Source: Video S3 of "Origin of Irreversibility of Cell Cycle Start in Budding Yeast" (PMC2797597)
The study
The authors rewire the G1 cyclin circuit of budding yeast, switch a cyclin gene on and off by changing the medium in a microfluidic chamber, and follow single cells to see how the Start module responds with or without CLN1,2 feedback.

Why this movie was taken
It shows the strain without endogenous CLN1,2,3 (cln1 cln2 cln3 GAL1pr-SIC1-4A MET3pr-CLN2). Cells were first blocked in G1 and loaded with undegradable Sic1-4A, an inhibitor of B-type cyclins. Exogenous CLN2 was then induced by two 15-min pulses of medium lacking methionine, at t = 540 and t = 690 min. Left: phase contrast. Middle (yellow): CLN2pr-Venus-degron, a short-lived reporter of CLN2 promoter activity; the bud-neck marker Cdc10-YFP also appears in this channel in the matching figure. Right (green): Whi5-GFP, a transcriptional repressor whose place in the cell is followed. White lines are cell contours. One image every 3 min; the printed clock runs from 513 to 798 min. Scale bar probably 5 µm (not stated for this movie). The bar under the middle panel is not explained.

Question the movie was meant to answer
How do Whi5 location, CLN2 promoter activity and cell shape behave over time around each pulse in cells without CLN1,2?

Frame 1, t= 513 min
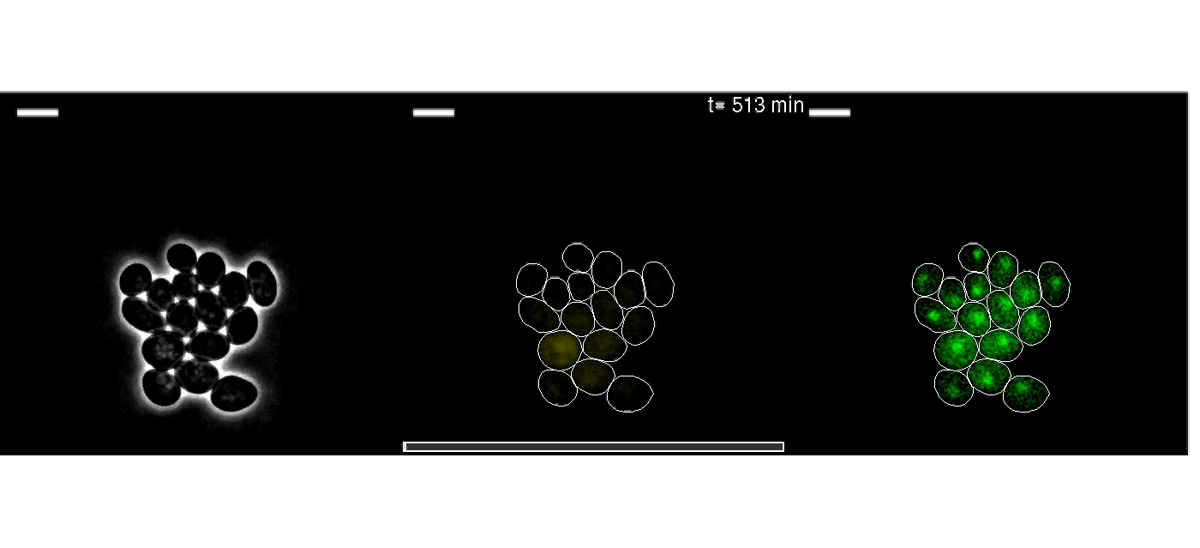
Start is the point in G1 where a budding yeast cell commits to division. Normally Cln3-Cdk1 begins phosphorylating Whi5, the repressor bound to the transcription factor SBF on G1/S promoters. Cln1 and Cln2, made from those promoters, then drive further phosphorylation, so Whi5 leaves the nucleus, the regulon switches on and budding begins. B-type cyclins later help shut SBF off.

Here all three endogenous CLN genes are gone, so the loop cannot sustain itself, and Sic1-4A holds B-type cyclin-Cdk in check. The only trigger is MET3pr-CLN2, due to be induced in 27 min. The experiment therefore asks whether a brief Cln pulse leaves a lasting commitment, or whether Whi5 returns and the promoter shuts off as Cln2 decays.

The cells are now waiting before Start. The cluster of about 16 is made of rounded or ovoid cells without obvious buds, as expected without Cln-Cdk activity. Whi5-GFP is concentrated in one spot in most cells, most likely the nucleus, where it can repress SBF. Accordingly the CLN2 promoter reporter is almost dark. A few of the larger cells show a weak, diffuse signal, one more clearly; this could be leaky promoter activity, remaining Venus or autofluorescence, and one frame cannot separate them.

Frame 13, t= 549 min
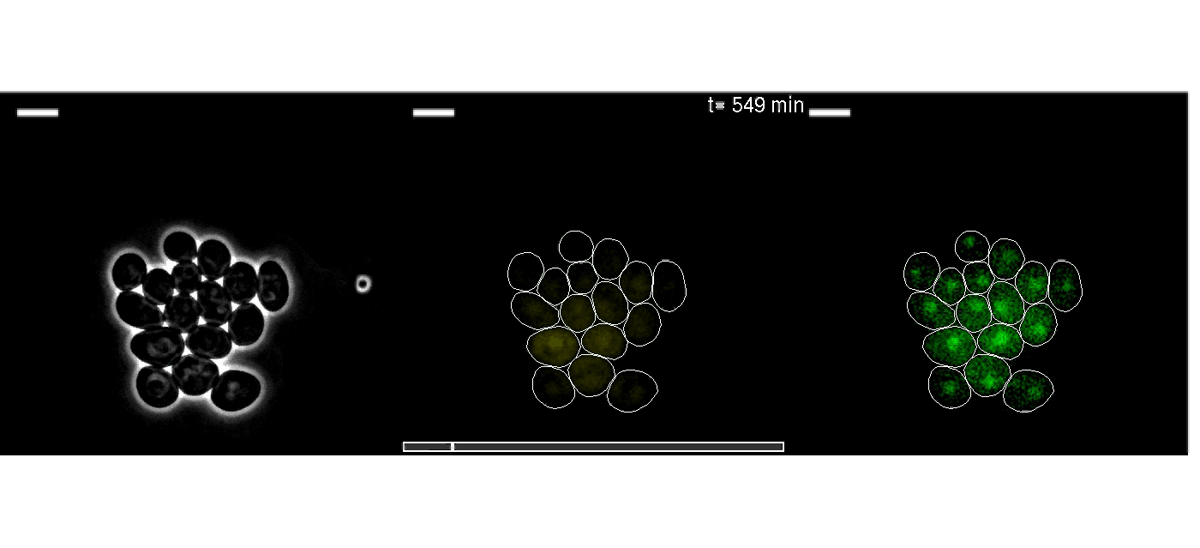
The cells are still held before Start but keep growing: the G1 block stops Cdk-driven commitment, not biosynthesis. Several are visibly larger, and the cluster spreads outward without any clear bud.

The inducing medium arrived only 9 min ago. MET3pr-CLN2 must first be transcribed and translated, and Cln2-Cdk1 must then phosphorylate enough Whi5 to drive it out of the nucleus. Whi5-GFP still has a central concentration in most cells, so repression probably still holds. The spots look softer in some cells, possibly the first Whi5 leaving, but the change is hardly larger than the variation between neighbouring time points.

The CLN2 promoter reporter stays dim. Its slight rise in some larger cells began before the pulse, so it cannot be credited to Cln2. Because the weak signal has lasted 36 min despite the degron, leftover Venus alone is unlikely; low leaky transcription or autofluorescence fits better. Venus must also fold and mature, so the reporter should trail Whi5 exit.

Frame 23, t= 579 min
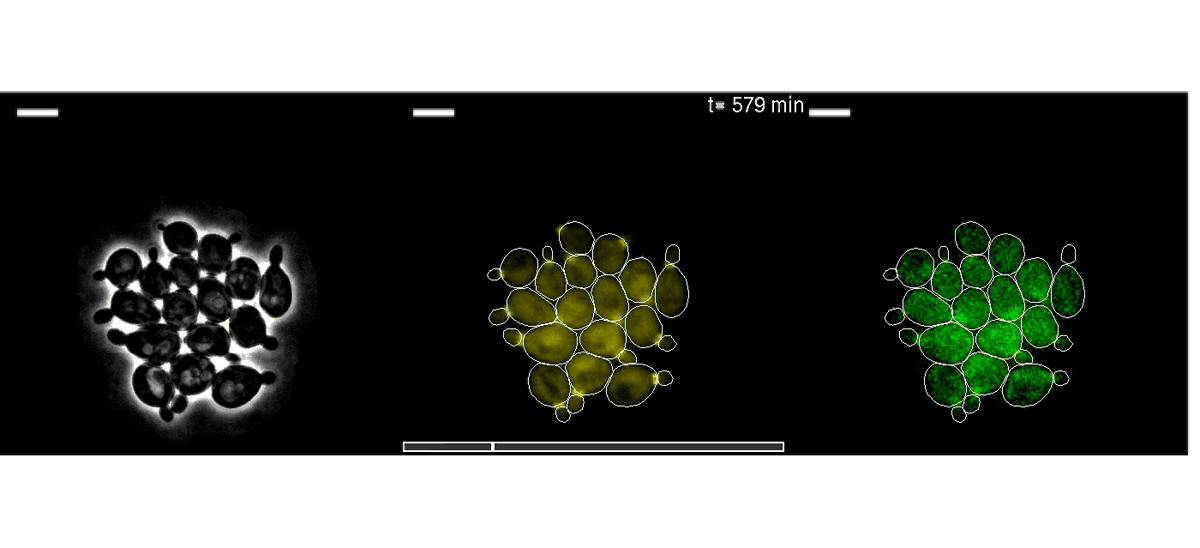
The Cln2 pulse has driven nearly the whole cluster through Start. Whi5-GFP spots fade by 555 min, just as the pulse ends, and are largely gone by 558-564 min. The signal is now spread through the cells rather than lost, so Whi5 has relocated, most likely because Cln2-Cdk1 phosphorylated it and promoted its nuclear export.

Freed of Whi5, SBF can fire: diffuse Venus climbs from about 564 min in almost every cell, including those dark before. This trails Whi5 exit, as expected if Venus needs time to be made and mature.

Polarity switches on at nearly the same time. Cortical patches, probably Cdc10-YFP septin, appear at 564 min, and buds grow from those sites by 570-579 min. Cln-Cdk is known to activate Cdc42 polarity, and Sic1-4A leaves Cln-Cdk free to do so.

Whi5 is still out 24 min after the pulse; lingering Cln2 or slow dephosphorylation could explain this, so lasting commitment is not yet shown.

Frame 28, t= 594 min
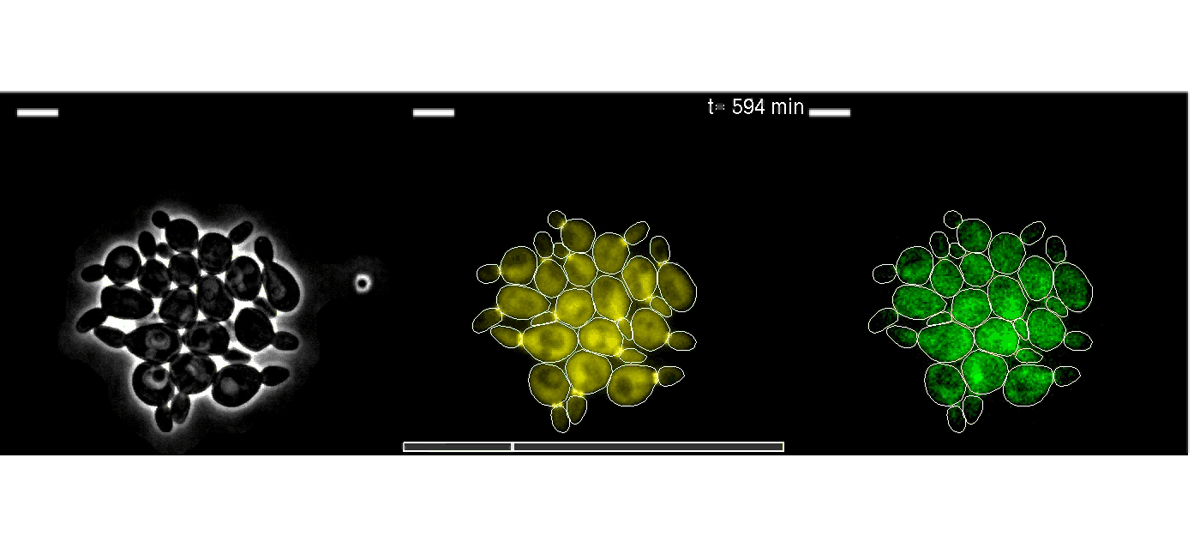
The cluster remains in the post-Start state 39 min after the pulse ended. Venus keeps climbing in nearly every mother cell, so reporter production still outpaces its degradation. Because Venus matures slowly, this partly reports transcription from some minutes earlier and does not prove that SBF is fully active now. Whi5-GFP is still mostly diffuse. Its channel also brightens in step with Venus from cell to cell, so some Venus light probably spills into it; where Whi5 sits is therefore more trustworthy than how much there is. One cell at the lower edge may have a brighter centre at 594 min, but a single hint is not evidence of re-entry.

Budding is spreading to the slower cells: a cell whose edge carried a cortical patch at 579 min has a bud by 588 min, and interior cells add buds up to 594 min. The patches now sit at the bud necks, supporting their identification as Cdc10-YFP septin.

The mothers, which had enlarged steadily before Start, have barely grown since about 561 min, while the buds expand fast: polarised secretion has redirected growth. Many buds lengthen rather than round up. B-type cyclin-Cdk normally switches buds from tip growth to isotropic growth, so Sic1-4A is probably keeping growth focused at the tips.

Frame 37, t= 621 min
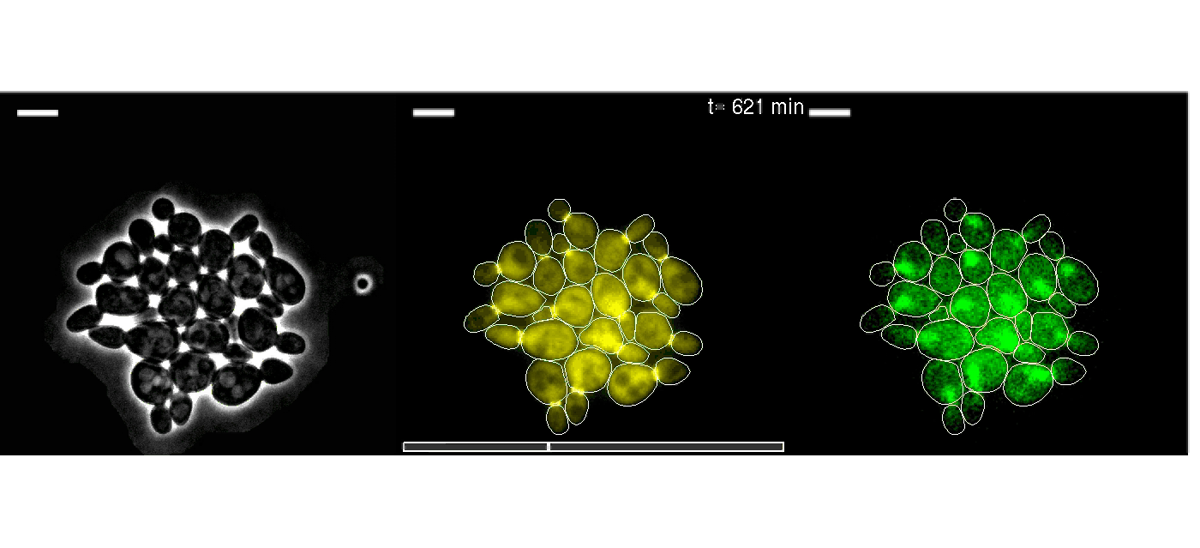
Whi5 is returning to the nucleus, so this Start was not locked in. From about 597 to 609 min, Whi5-GFP gathers again into one spot in cell after cell, and most mothers keep it through 621 min. The bright centre that seemed only a hint at 594 min persists and strengthens, so it was probably early re-entry. The likely cause is Cln2 decay: MET3pr-CLN2 has been off since 555 min, and Cln2 has a half-life of about 10 min in other work (PMC5221467). With no endogenous CLN1,2 to replace it, phosphatases can outpace Cln-Cdk.

In a normal cycle Whi5 re-enters at mitotic exit. Here most mothers hold a single spot, often near the neck, and their buds have none, so re-entry comes without visible nuclear division, consistent with the Sic1-4A block. One mother-bud pair near the upper left edge differs: Whi5 stays diffuse in both bodies.

Venus levels off near its peak. Slow maturation and remaining mRNA could sustain it after repression resumes, so promoter shut-off is not yet demonstrated.

Buds persist and keep enlarging, with Cdc10 at most necks, but their lengthening slows several-fold from about 600 min and they widen more than before. Loss of Cln-Cdk drive to the tip could explain this, although early bud growth may also slow by itself.

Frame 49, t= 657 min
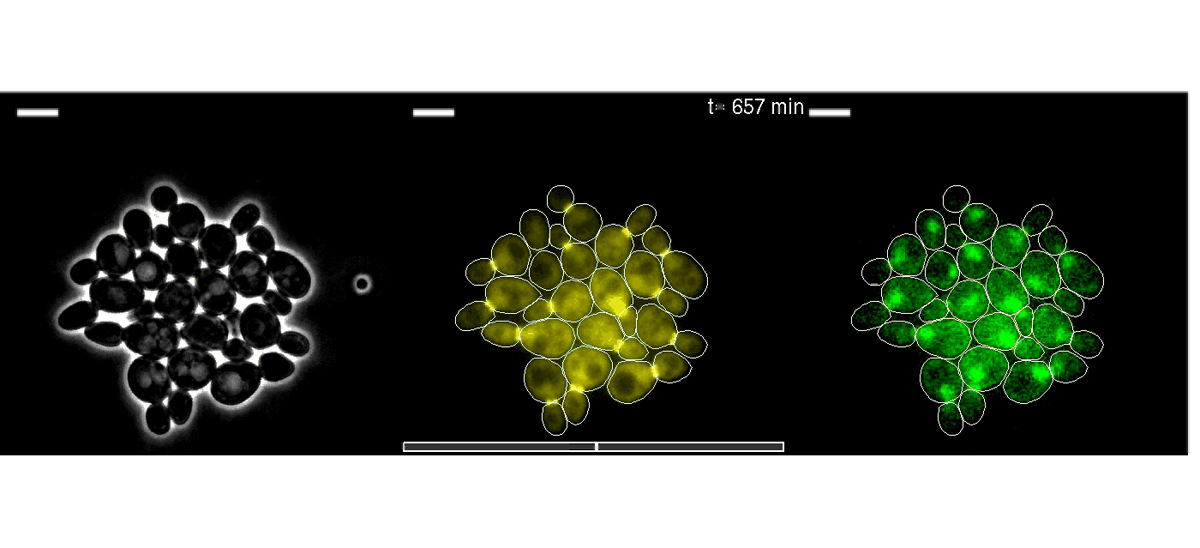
The CLN2 promoter is shutting off, so both molecular signs of Start have now reversed. Venus fades from about 627-633 min and by 657 min has lost roughly 30% of its peak in the typical mother, although some central cells stay relatively bright. Transcription has therefore probably fallen below what the degron removes. Cdc10-YFP at the necks stays bright in the same channel, which argues against bleaching as the main cause; growth of mothers and buds dilutes the reporter somewhat, but probably not enough to explain it all. Whi5 began returning roughly 30 min before this fall, a lag that slow maturation and leftover mRNA could explain. Since Sic1-4A restrains the B-type cyclins that normally help silence SBF, Whi5 rebinding as Cln2 decays is probably enough.

One mother-bud pair behaves differently. Whi5 stays out of the nucleus there until 651 min, then at 654 min a spot appears in mother and bud together, within one 3-min step. Two nuclei regaining Whi5 at once is what mitotic exit would produce, so this pair probably escaped the Sic1-4A block and completed a real cycle; why is unknown.

The other buds do not reverse. Their outlines gain nearly 30% in area from 621 to 657 min, mostly by widening, and keep Cdc10 at their necks. These cells resemble pre-Start cells in Whi5 and promoter state, yet carry the first bud.

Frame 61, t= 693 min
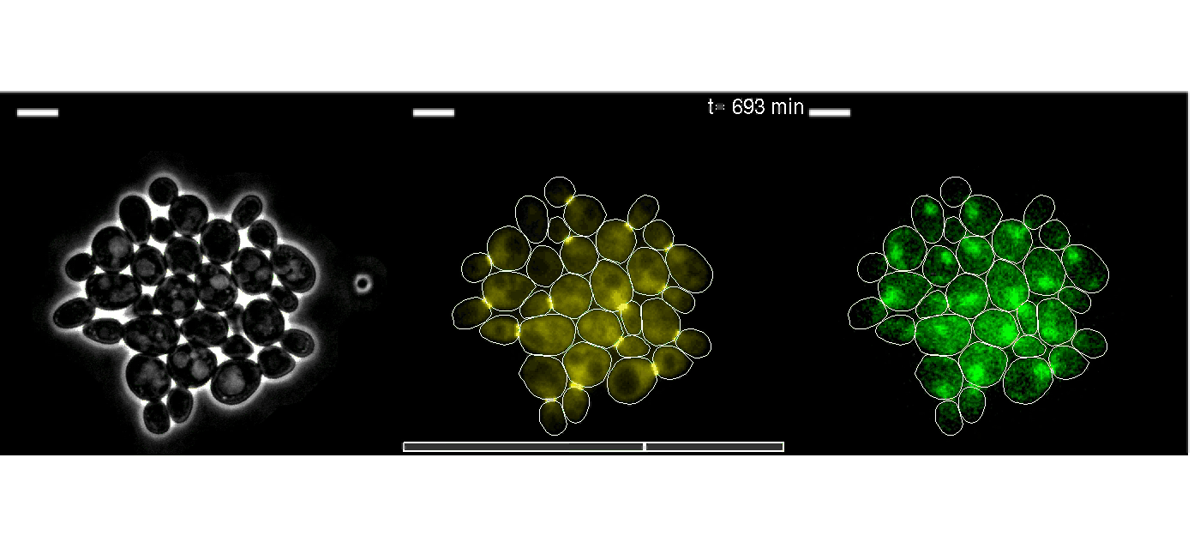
The cells have settled back towards a pre-Start molecular state. Venus fades steadily across the cluster to about half its peak in the typical mother, while central cells keep a moderate signal. The mother and daughter that regained Whi5 together at 654 min are among the darkest, as expected if they finished a cycle and silenced SBF fully. With promoter firing low, the degron is probably clearing the remaining reporter, and cells that made more Venus would take longer to empty; out-of-focus light from neighbours may add to the central signal. Cdc10-YFP stays distinct at most necks, so bleaching still cannot explain most of the loss.

Whi5-GFP remains in one spot in most mothers, consistent with continued repression of SBF. In that one pair each body keeps its own spot, and the daughter now stands slightly apart, so it has probably divided. In the rest, the cells and first buds enlarge a little, but no new bud or separation appears, so the septin-marked necks and first buds persist without detectable Start activity.

The second pulse began only 3 min ago, too early for a response: Whi5 took about 15 min to leave last time. It will test whether the module can fire again, and whether renewed Cln2 extends the old bud or starts another.

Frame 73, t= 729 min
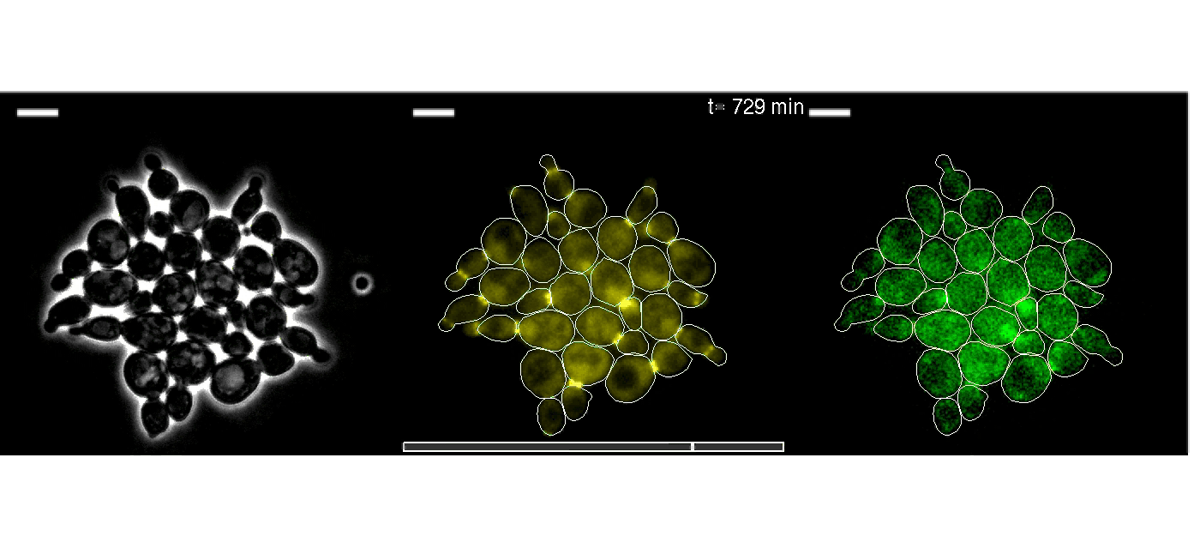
The second Cln2 pulse drives the cells through the molecular steps of Start again, so the module has reset rather than become refractory. Whi5-GFP still forms nuclear spots at 699 min, softens by 705 min and is diffuse in most cells by 711-717 min, closely repeating the first exit. With no CLN1,2 feedback, renewed Cln2-Cdk1 is the likely cause.

The CLN2 promoter is probably firing again, but weakly in this reporter so far: Venus rises in some previously dark cells and first buds, while the brighter mothers change little. Remaining Venus and slow maturation make early transcription hard to see.

Polarity restarts mainly at the far ends of the first buds. Tips sharpen around 717 min, small outgrowths appear by 723 min and lengthen by 729 min. Pinched bases, some with new Cdc10 signal, suggest new buds rather than simple extension. Old septin necks persist, so cytoplasm, and thus Cln2-Cdk1, may still pass from mother to bud.

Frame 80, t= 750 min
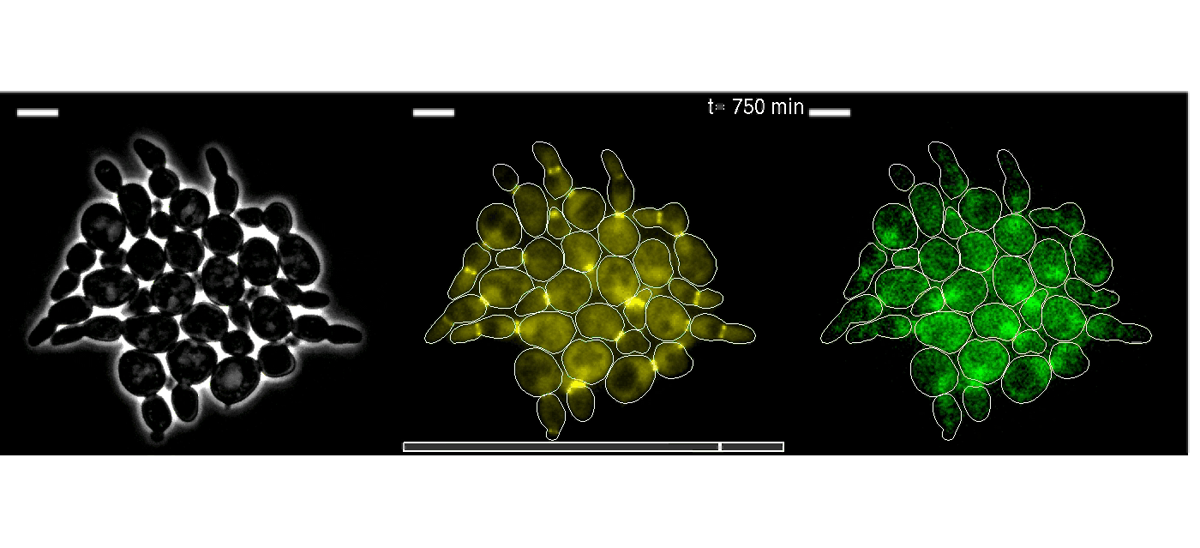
The cells are now carrying out morphogenesis from the second Start, and the tip outgrowths prove to be true second buds. They lengthen steadily through 750 min into narrow lobes, giving chains of mother, first bud and second bud. Many carry a Cdc10 band at the new junction as well as the old one, so fresh septin assembled with each bud. The narrow shape again fits growth kept at the tips while Sic1-4A restrains B-type cyclin-Cdk.

The pair that divided after the first pulse uses the second differently: mother and daughter each make a bud of their own by about 738-741 min, as two independent cells would. One large mother at the lower edge also gains a tiny nub from about 741 min, so undivided mothers may not be wholly excluded from budding.

Venus rises modestly in most mothers, supporting renewed CLN2 promoter firing, though still on top of leftover reporter.

Whi5 is already starting back. A central cell shows a brighter focus from about 741 min, cells at several edges of the cluster follow by 747-750 min, and roughly half the mothers now have some nuclear concentration while the rest remain diffuse. This is 36-45 min after shut-off, close to the 42-54 min seen after the first pulse, so decay of Cln2 without replacement is again the likely cause.

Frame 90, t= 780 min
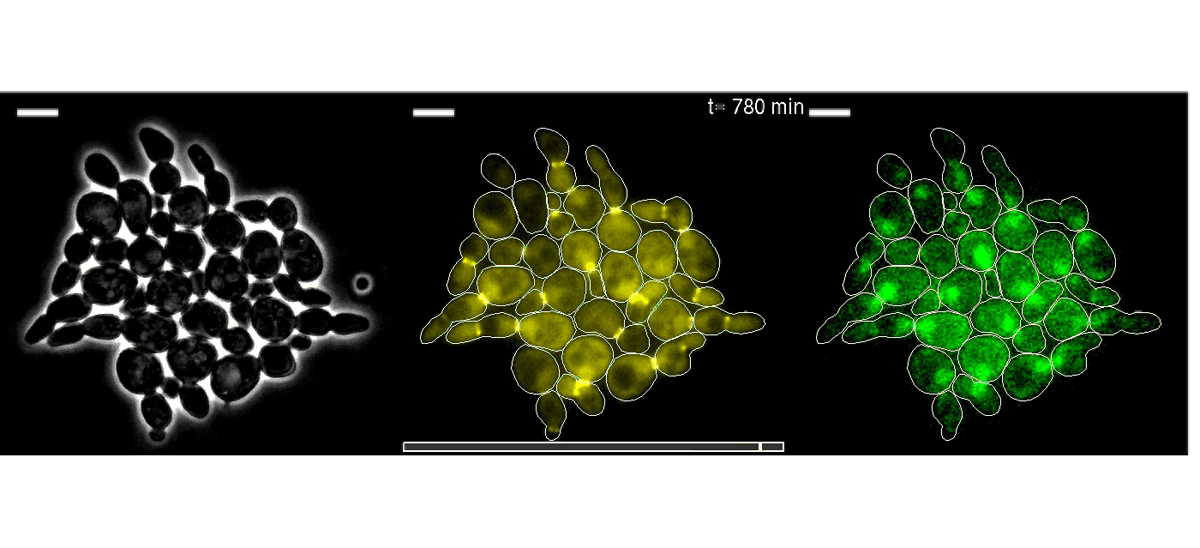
The Whi5 switch is reversing a second time, so renewed commitment again fails to outlast the Cln2 pulse. Whi5-GFP gathers into distinct spots through 750-756 min, most mothers have one by about 762 min, and they hold it through 780 min. The typical cell reaches this point 45-50 min after shut-off, about the same delay as the first time, as expected if the clock is Cln2 decay rather than the cell's history. Decay of Cln2-Cdk1 without CLN1,2 replacement remains the likely cause, letting phosphatases restore nuclear Whi5.

Not every bright point in the smaller bodies is a nucleus. In the left-hand chains some coincide with the Cdc10 band and are probably its light spilling over. The daughter born after the first pulse is different: its own spot returns by about 762 min and its bud has one by 774 min, so its nucleus has probably divided again.

Venus stays high or rises slightly in most mothers, so promoter shut-off is not yet visible. After the first pulse its fall lagged the start of Whi5 return by about 30 min, so slow maturation and remaining mRNA could again explain the delay.

Second buds persist and some broaden slightly, while Cdc10 remains at many necks. The lower mother's nub has hardly grown, so it may have stalled.

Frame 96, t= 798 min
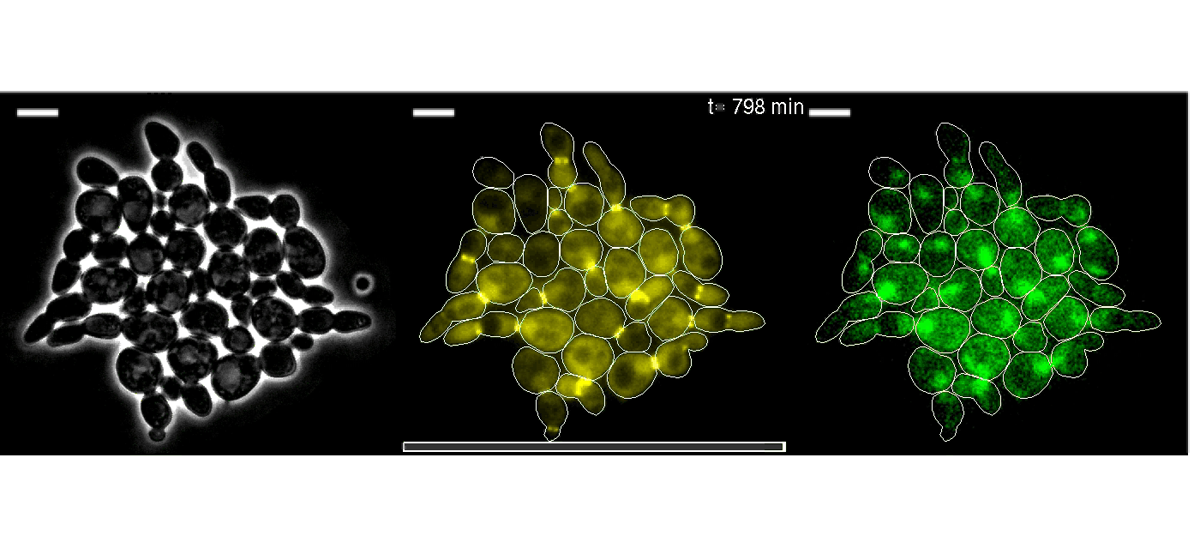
The CLN2 promoter is probably beginning to shut off again, completing a second reversal of Start. Whi5-GFP stays in one spot in most large cells, so re-entry has held since about 762 min, consistent with continued repression of SBF. Venus has stopped rising in most mothers, and in six or seven of 16 it is 5-25% below its recent peak by 798 min, while many central ones remain bright. The loss is small, but its timing fits: after the first pulse, Venus began to fall 72-78 min after shut-off, which here would be about 777-783 min.

The mother that divided after the first pulse is among those losing most Venus, and by about 792 min it and its new bud each hold a Whi5 spot, so this lineage has probably completed a second nuclear division. In the other cells morphology does not follow the molecular reversal: first and second buds persist with little further growth, many necks keep Cdc10, and no clear separation appears.

Across both pulses, then, Whi5 exit and promoter firing last only transiently without CLN1,2, while each round leaves lasting buds. This supports a role for CLN1,2 feedback in sustaining commitment, although this movie alone contains no cells with CLN1,2 for comparison.

